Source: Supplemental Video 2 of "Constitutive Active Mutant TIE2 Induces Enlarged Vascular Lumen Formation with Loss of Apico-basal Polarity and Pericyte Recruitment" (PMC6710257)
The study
The authors work with human umbilical vein endothelial cells (HUVEC) in culture. They compare normal HUVEC with HUVEC engineered by retrovirus to express TIE2-L914F, a constitutively active form of the receptor tyrosine kinase TIE2. L914F is the most frequent TIE2 mutation found in patients with venous malformation. They study growth, movement and vessel formation in these cells.

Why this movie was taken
It is the scratch-wound part of the cell movement tests; a companion movie shows cells moving without a wound. Two panels, labelled in the frames: HUVEC on the left, HUVEC-TIE2-L914F on the right. Phase contrast, with no fluorescent marker. By the methods, confluent cells were treated with 2 mM hydroxyurea for 4 h to prevent proliferation, scratched with a pipette tip, washed, and filmed in low-serum medium (0.5% FBS). The cell-free strip is the scratch. Wound time-lapses ran up to 5 h and single cells were tracked over 2 h; the interval and exact length of this movie are not stated. No clock or scale bar is printed; 97 frames.

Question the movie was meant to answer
How do endothelial cells with and without mutant TIE2 move in response to a scratch wound?

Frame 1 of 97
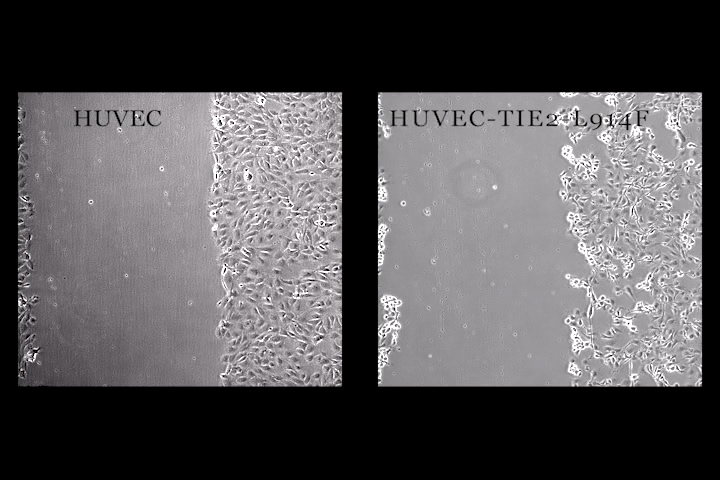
Endothelial cells line vessels as a single sheet, bound to neighbours by junctions such as VE-cadherin and to matrix by integrins. A scratch removes neighbours on one side; border cells normally respond by extending Rac-driven lamellipodia into the free space, gripping the matrix and pulling followers along through their junctions. TIE2 normally responds to angiopoietins and, at cell contacts, signals through PI3K-AKT to favour survival and a stable, quiet endothelium. L914F signals without ligand, so the test is whether constant TIE2 activity alters this directed, collective advance. Hydroxyurea blocks DNA synthesis, so gap filling should mainly reflect spreading and migration.

The control HUVEC are still a nearly continuous sheet of short, closely packed cells with a fairly straight cut edge, and no broad protrusions yet reach into the wound. The TIE2-L914F cells already differ: many are thin and spindly, bare patches open within the layer, and the margin is ragged, with rounded, phase-bright cells clumped on both sides of the wound. That rounding suggests retracted or weakly attached cells, probably because the mutant layer peels more easily under the pipette tip, though uneven scratching or lower density could contribute. The two wounds therefore do not start from equivalent edges, and one frame cannot show motility.

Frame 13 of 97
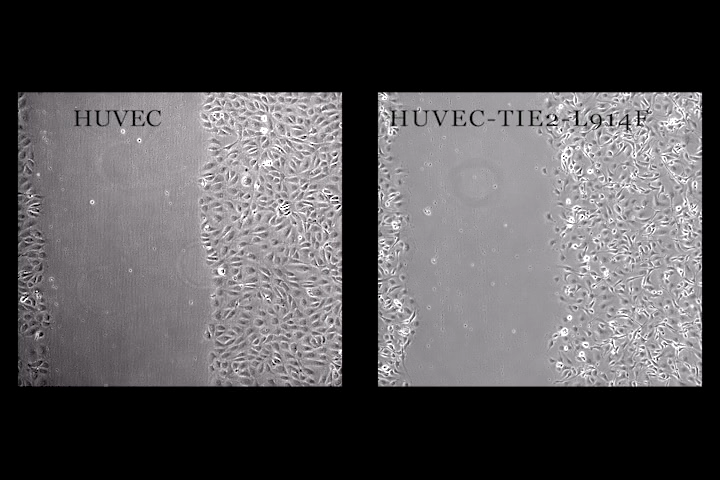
The TIE2-L914F layer is mainly recovering from retraction. Most of its rounded clumps loosen and flatten, and thin cells spread into the bare patches, which have largely filled by about the middle of this interval. This fits integrins re-engaging matrix and actin-driven spreading after scratching and washing; the speed, with division blocked, argues against new cells. My earlier suggestion of peeling or low density now looks less likely: most of those cells were contracted but alive and still attached, though a few remain rounded.

Both wounds also narrow from their two sides, so this is real advance rather than stage drift. Control HUVEC move as a near-continuous sheet, border cells keeping close to their followers, probably through intact junctions. The mutant front is looser, with separate cells ahead of the margin and followers pointing in many directions, suggesting weaker cell-cell coupling. Because respreading itself pushes the mutant edge outward, its early gain cannot yet be read as faster migration.

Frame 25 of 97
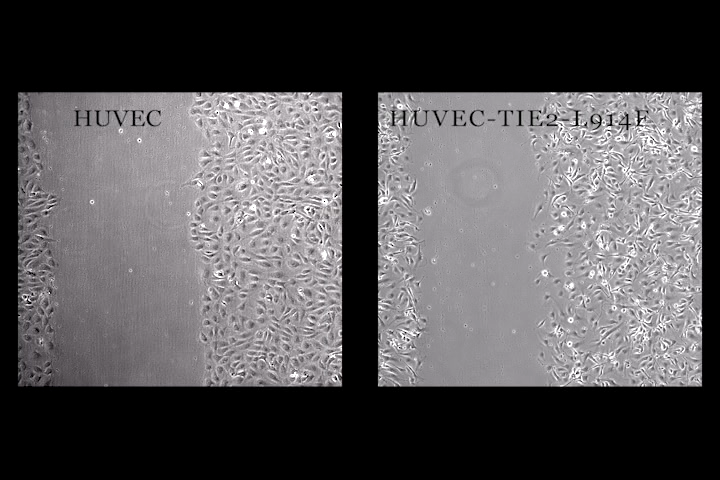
Both layers are now migrating into the wound, but they do it differently. Control HUVEC advance as a sheet: the front bulges locally, a few border cells reach ahead, and elongated cells on the opposite side point into the gap, while followers stay close and keep the layer closed. That fits leader cells pulling on coupled neighbours.

TIE2-L914F cells advance as a loose stream. Both edges move in while debris in the gap stays put, and over this interval the mutant wound narrows by about twice as much as the control, its largest gain over the control so far. Most clumps had already flattened, so late respreading can explain only part of it. Single spindly cells lead, open spaces appear behind them, and neighbours inside the layer keep regrouping. The motion therefore extends beyond the edge, probably through sustained PI3K-AKT signalling and weakened junctions, though this assumes both panels share one frame interval.

Some mutant cells still round up, one group as a touching pair. Retraction could explain this, but cells already past S phase could still divide, so my earlier argument against new cells was too firm.

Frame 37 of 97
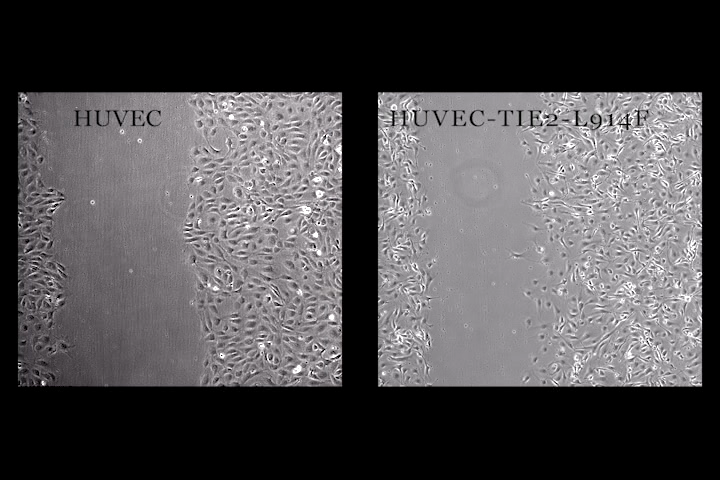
Both layers keep closing the wound, and the cells differ more in how they move than in how far they get: the two edges have advanced by a roughly similar small amount in each panel, so constant TIE2 signalling shows no obvious speed advantage here.

Control HUVEC now pull forward in coordinated groups. Elongated cells form a wedge on one border and a bulge on the other, with followers stretched behind them and few gaps opening, as expected if leader traction passes through cell-cell junctions.

TIE2-L914F cells disperse. The margin thins into separate cells, a spindly one reaches well ahead with no follower attached, and bare spaces persist behind. One file of long cells does point straight into the gap, so mutant cells can still orient to the wound; what seems weak is keeping that direction together across neighbours. Reduced fibronectin deposition by TIE2-mutant endothelium, and weaker polarisation of L914F cells in three-dimensional co-culture, are reported elsewhere (PMC13493436) and could contribute. Fewer mutant cells remain rounded, so respreading probably continues.

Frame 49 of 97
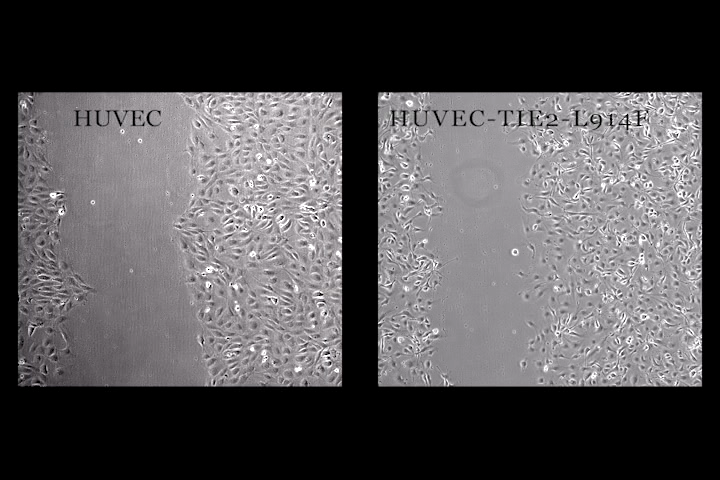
Control HUVEC are concentrating their advance into multicellular fingers. On one border the bulge has sharpened to a point, with elongated followers fanned behind a tip cell. On the opposite border a lower group has stretched steadily into a second, longer wedge. The wedge above it gains little, and cells there are rounded by the end. Traction from leaders probably aligns followers through intact junctions, so some fingers win while the edge between them moves slowly.

The TIE2-L914F cells still advance on both sides, but without durable leaders. The spindly cell ahead of the margin makes little net progress and ends as a bright, round cell, still without followers. The file of long cells has broken into separate cells, and neighbours inside the layer keep changing orientation. Constant TIE2 signalling thus seems compatible with vigorous movement but not with sustained shared direction.

Rounding, now seen in both populations, could mean contraction, detachment or residual mitosis; no division of the rounded scout is visible.

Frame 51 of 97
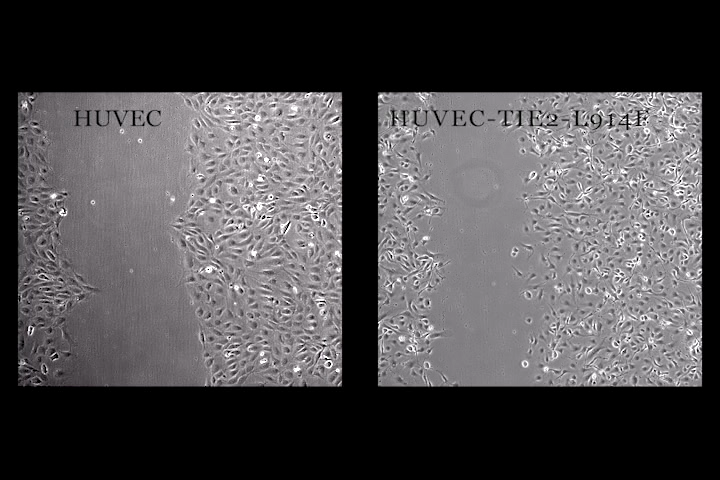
This interval is a single short step, and it separates slow border advance from fast changes in individual cells. Control HUVEC keep both fingers: each tip gains only slightly, with elongated followers still aligned behind it, so the same leaders persist, probably through junction-borne traction. Deeper in that sheet, one cell shortens into a thin, bright wedge without opening an obvious gap, which suggests local contraction that neighbours absorb, though mitotic rounding is possible.

TIE2-L914F cells rearrange more in the same step. Behind the wound, several elongated cells draw together into a sharper star while another cluster nearby loosens, and a thin process projecting from the opposite border is no longer as extended. Contacts and protrusions therefore seem short-lived, which fits poor retention of shared direction.

The rounded mutant scout now looks like two small touching bodies, so my note that it showed no division needs revisiting: it may be completing a division begun beyond the hydroxyurea block, although respreading into a lobed shape could look similar.

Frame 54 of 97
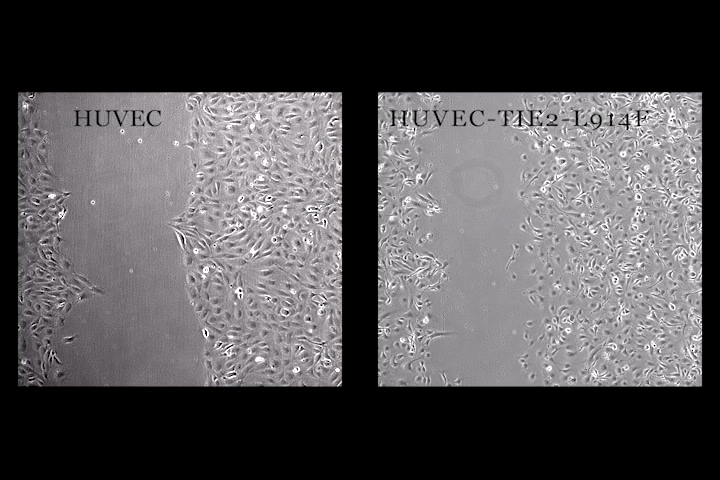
TIE2-L914F border cells are cycling quickly from rounded to spread, with little net advance. The two touching bodies ahead of the margin flatten, then become two thin, linked cells, each with what looks like its own cell body. This strengthens the division reading, presumably a cell already past S phase when hydroxyurea was added, although one cell stretching out remains possible. The pair lies more along the wound than across it, so respreading has not restored wound-directed polarity. Other rounded cells near that margin also flatten or become spindly, while the starburst cluster behind it disperses, consistent with fast adhesion turnover and brief contacts.

Control HUVEC keep both fingers. One tip sharpens as the cells behind it lengthen into a tight, converging bundle, probably under shared traction, yet it gains little distance. Lower on the opposite border, one control cell now appears separate from the sheet, so cohesion is stronger in controls but not absolute.

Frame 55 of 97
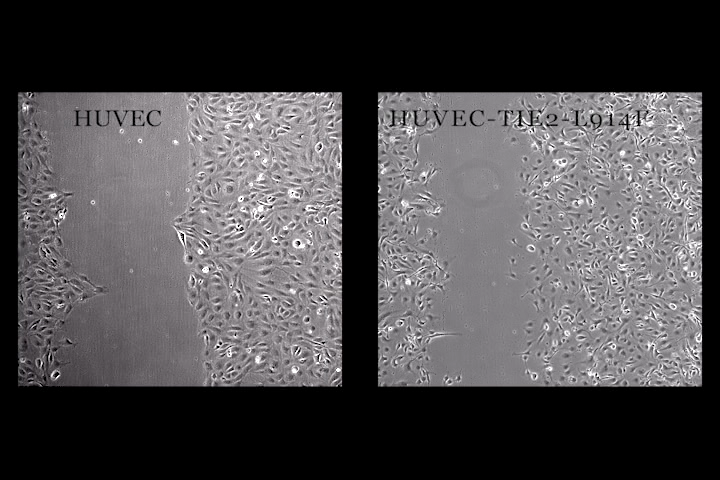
The control finger with the tight bundle recoils slightly. Its tip pulls back toward the sheet while the border cell just behind it, still tethered at both ends, turns bright and condenses from a long crescent into a wedge. Shortening of that one cell may have outpulled the leader's grip on the matrix; it could be plain contraction or the rounding that precedes division. The sheet does not tear, so the neighbours seem to take up the slack through their junctions. The wedge on the opposite border holds its tip and perhaps gains a little, so leading positions persist even as individual protrusions slip.

The TIE2-L914F pair ahead of the margin has lost its thin link, leaving shorter, apparently separate bodies spaced along the wound. That fits daughters parting or cells that simply let go, and neither heads clearly inward. On the opposite mutant border, rounded cells at the front of one cluster partly flatten, elongated cells below rearrange along the edge, and a long process reaches slightly farther. Local shape thus turns over quickly while neither mutant border clearly advances.

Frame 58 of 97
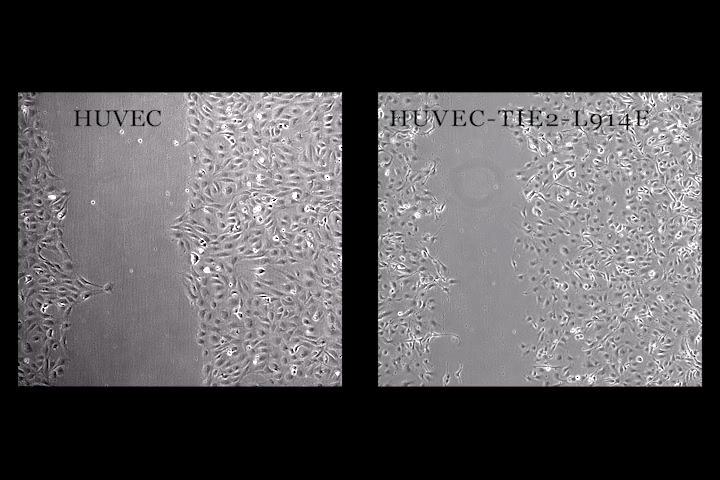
Control HUVEC recover the finger that recoiled, and cells divide behind it. Its tip reaches forward again, almost to its earlier position, with followers still fanned behind it. The bright wedge behind the tip gives way to two flat cells side by side, and a bright oval cell deeper in the fan splits into two touching bodies; another cell at the base rounds up. Some control cells therefore also pass mitosis despite hydroxyurea, presumably because they were beyond S phase. The opposite wedge gains: its tip cell advances and broadens, as a new lamellipodium would, over a narrowing stalk. Behind that wedge an oval opening appears, rimmed by curved, stretched cells where bright, rounded cells had been, so the sheet is not fully closed.

TIE2-L914F cells lose comparable reaches. On one border, long cells push a thin process into the wound, then draw it back and shorten into a bright cluster. Of the bodies ahead of that margin, one becomes spindly along the wound and another drifts back toward the layer. The long process on the opposite border bends without clear gain. Mutant cells thus still protrude toward free space, but probably fail to stabilise adhesions.

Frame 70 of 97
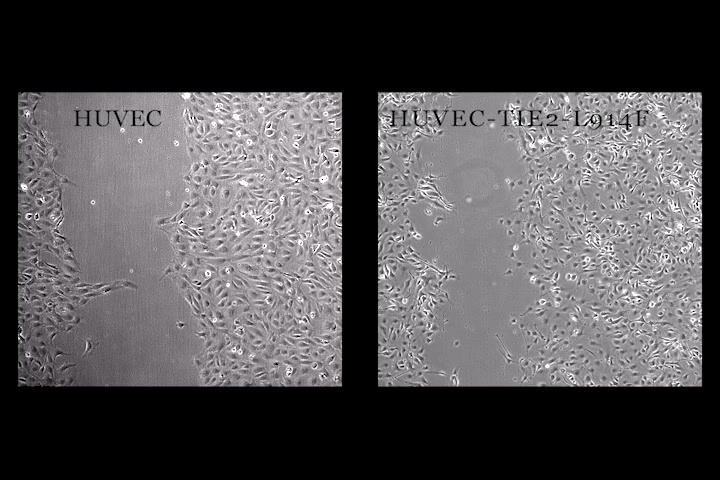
Control HUVEC turn one finger into a long, narrow strand. On the border with the longer wedge, the tip cell advances steadily and followers line up almost in single file, probably because its traction passes along end-to-end junctions. The oval opening behind it blurs but does not clearly fill. The opposite finger gains mostly early, then slows; the rounded cell at its base gives way to two flat cells, so that rounding was probably division, and a small new point forms below it. Two control cells lie free in the wound; the one beside the finger border barely advances, suggesting that separation alone does not speed progress.

TIE2-L914F cells gather into clumps instead. Late in the interval a star-shaped group on one border stretches into an oblique bundle pointing into the wound, but bare bays open around it, as if contraction pulled neighbours apart. The long process below bends, then comes away as a separate thin cell that shortens into a small body lying along the wound. My earlier note overstated the failure to share pull: mutant cells can align locally, though whether this bundle lasts is unclear.

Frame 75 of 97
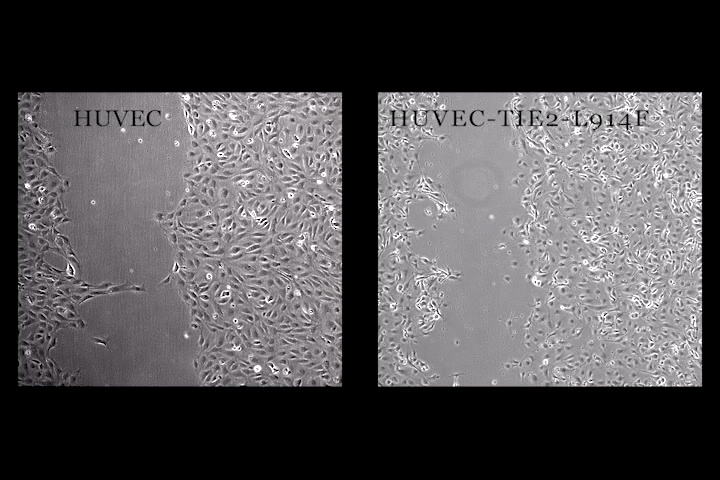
Control HUVEC keep extending the strand. The tip gains slightly as the strand narrows, while near its base the oval opening in the layer sharpens, bordered by stretched cells. On its wound-facing rim one spread cell draws in and rounds up brightly within a few frames, which uncovers more bare surface; contraction is possible, but such quick rounding also fits entry into mitosis, so strand tension need not have pulled a contact apart. From the opposite border, the small point below the other finger becomes a compact, elongated cell reaching toward the strand tip, and the two sides are now close, without visible contact. The free cell beside that border elongates toward it and is no longer seen apart, so it probably rejoins.

TIE2-L914F cells answer whether their oblique bundle lasts: it persists, but its front bunches up and gains almost nothing. The bundle below it also shortens into a spiky cluster, and the bay between them stays open. Opposite, several cells line up along the edge while separate ones move ahead of it. Mutant cells can thus share tension locally, but here it seems to gather cells rather than drive the border forward.

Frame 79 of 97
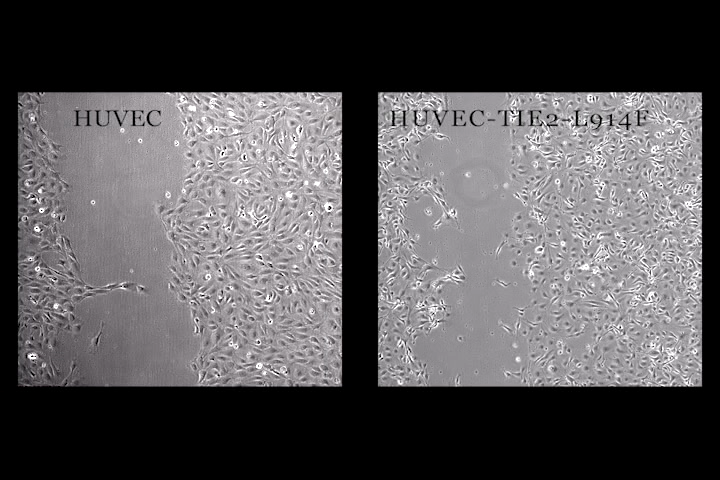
Control HUVEC stop gaining ground at the strand. Its tip holds position while the strand thins to a chain of narrow cells, so tension probably now balances the leader's grip. At its base the bright, rounded rim cell lengthens, splits into two bodies that move apart, and one of them spreads into the hole. That sequence is best read as a division, so the rounding I saw was probably mitotic, and a daughter helps to close the opening. The compact cell that reached toward the strand from the opposite border briefly extends, then is drawn back into the sheet, so the two sides do not join. The other finger also holds, with border cells elongating along the edge below its tip, perhaps under tension there. The free control cell turns to lie more along the wound, without clear progress.

TIE2-L914F bundles now lengthen: the upper one extends obliquely, more along the wound than across it, and the lower one edges forward. My earlier note that tension mainly gathers these cells was too strong. Opposite, loose cells ahead of the margin spread and become spindly, still pointing in mixed directions.

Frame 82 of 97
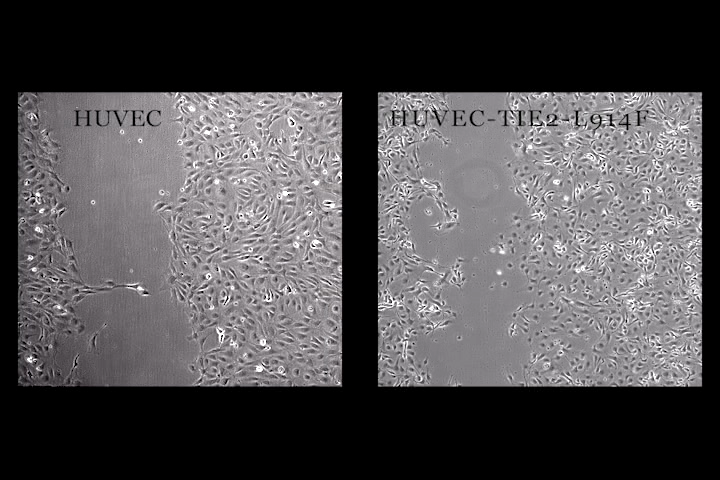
Control HUVEC regain a little ground at the strand. Its tip cell brightens and edges forward while the cells behind it stretch into a thinner cable, so the balance I inferred between tension and grip was only a brief pause. The leader still holds its followers, probably through end-to-end junctions. On the opposite border, cells facing the tip again form a small point, but the two sides remain apart.

TIE2-L914F bundles stop lengthening and rearrange in place. The upper one keeps its reach as its cells become shorter and more distinct, and a cell at its end spreads back toward the bay. The lower one splays into a spiky fan, still tethered to the layer by thin cells. Tension is probably being redistributed as contacts change. Opposite, the spindly cells ahead of the margin give way to scattered compact bodies, suggesting lost polarity. Bright, blurred bodies nearby may be detached cells or drifting debris, so cell death cannot be inferred.

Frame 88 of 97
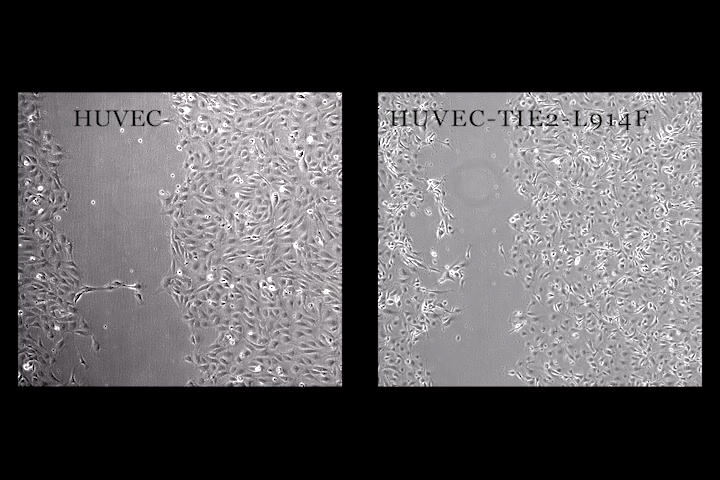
Control HUVEC stop converting tension into advance. The strand's leader holds position for most of the interval, then swings round to lie more along the wound and loses some reach, as if front adhesions slipped under the strand's pull. Its followers remain linked. Facing it, border cells spread and extend a fine process, but no bridge is visible. Below the strand, the free control cell swings round, stretches toward the sheet and links end to end with a border cell, so lone controls can rejoin. The other finger blunts gradually: its tip gives way to a broad, spread front slightly nearer the sheet, so border cells there stay cohesive while one leader loses dominance.

TIE2-L914F cells shorten and steepen the upper bundle until it lies largely along the wound, almost islanded by bare space, probably because links to the layer weakened. Below, one spindly cell lies ahead of the fan and another ahead of the opposite margin; they come close, but both point mostly along the wound, so protrusion again outlasts shared direction. The bright, blurred bodies disappear quickly, favouring drifting material over crawling cells, although detached cells remain possible.

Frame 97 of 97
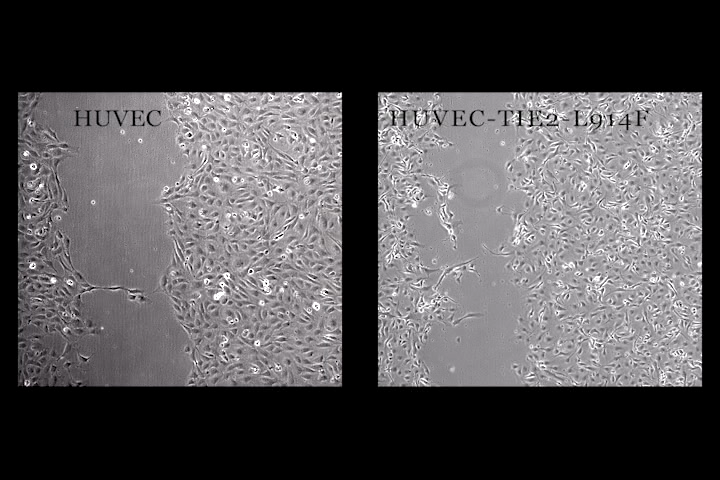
Control HUVEC briefly join the two sides of the wound. A fine process from the facing border meets one from the strand tip, and a continuous thread spans the gap across several frames before thinning to an apparent break at the end, so contact is made but not consolidated. The strand keeps its reach as a thin cable, its tip cells become compact, and cells at its base stretch along the border, probably under shared tension. The blunted finger sharpens again, with followers converging behind its tip, so my note that its leader lost dominance described only a pause. The cell that had rejoined lets go again.

TIE2-L914F cells briefly orient across the wound. At the opposite margin, a compact border cell sends out a long process, probably the scout that previously lay along the wound, while the facing fan draws into an oblique bundle pointing toward it. They almost meet, then the process curves. The upper bundle lengthens mainly along the wound.

Neither wound closes. Mutant cells can sense free space and protrude vigorously; constant TIE2 signalling more likely disturbs persistence and coordination than motility itself.

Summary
Endothelial cells normally close a wound as a coupled sheet: border cells grip the matrix and pull, and junctions pass that pull to followers. No clock is printed, so times are frame numbers. At frame 1, control HUVEC form a nearly continuous layer, while TIE2-L914F cells are retracted into bright clumps with bare patches. By frame 13 most mutant cells respread, and by frame 25 both wounds narrow from both sides. Control HUVEC then concentrate their advance into fingers (frames 37–58). One slips back at frame 55 and recovers by 58; the opposite one becomes a single-file strand by frame 70, stalls and turns around 79–88, touches the facing border through a fine thread at 91–96 and seems to have lost it at 97. TIE2-L914F cells advance as a loose stream, much of it before frame 49. Afterwards their protrusions and rounded shapes turn over quickly, and from frame 70 oblique bundles form beside bare bays. Some cells appear to divide in both panels despite hydroxyurea. Neither wound closes.

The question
Both populations move into the wound, but differently. Control HUVEC advance cohesively behind lasting leaders (frames 49, 55, 79, 97), with a few cells breaking free and some rejoining. TIE2-L914F cells disperse, change direction and neighbours often, and lead with short-lived protrusions or bundles lying partly along the wound (frames 49, 55, 79, 97). From one true image to the next, about 85% of small patches in the control sheet remain recognisable, against about 30% in the mutant. The mutant gap narrows by about 60%, the control gap by about 45–50%; most of the mutant lead arises at frames 13–25, when respreading may still contribute, and the gains are otherwise similar. Without a wound, in the companion movie, mutant cells also shift about two to three times farther per image. The movie answers partly: clear for style of movement, only suggestive for speed. Without scale, a stated interval, single-cell tracks or replicates, persistence cannot be measured, and junction or signalling mechanisms remain inferred.

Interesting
First, TIE2-L914F cells begin retracted and respread within about 13–25 frames. They may be more contractile or less firmly attached; the recovery is clear, but the cause is uncertain because scratching may have differed. Matched barrier-removal wounds, traction force microscopy and ROCK inhibition would test this.

Second, a control finger thins into a strand while an oval hole sits in the sheet behind it. The hole opens by frame 58, sharpens when a rim cell rounds up at 73–75, and fills as that cell apparently divides and a daughter spreads into it (76–82). Mitotic rounding, rather than leader tension alone, may therefore open weak points in the sheet. I am confident of the strand and the hole, fairly confident of the division. Laser cutting the strand, with VE-cadherin and chromatin imaging, would separate tension from mitosis.

Third, mutant cells form bundles that persist yet turn along the wound (frames 70–97). Local cohesion may survive while front-rear polarity fails. This is tentative, since few bundles are seen. Golgi orientation, neighbour-correlation tracking, PI3K inhibition and supplied fibronectin could separate polarity from adhesion defects; wild-type TIE2 should be included as a control.

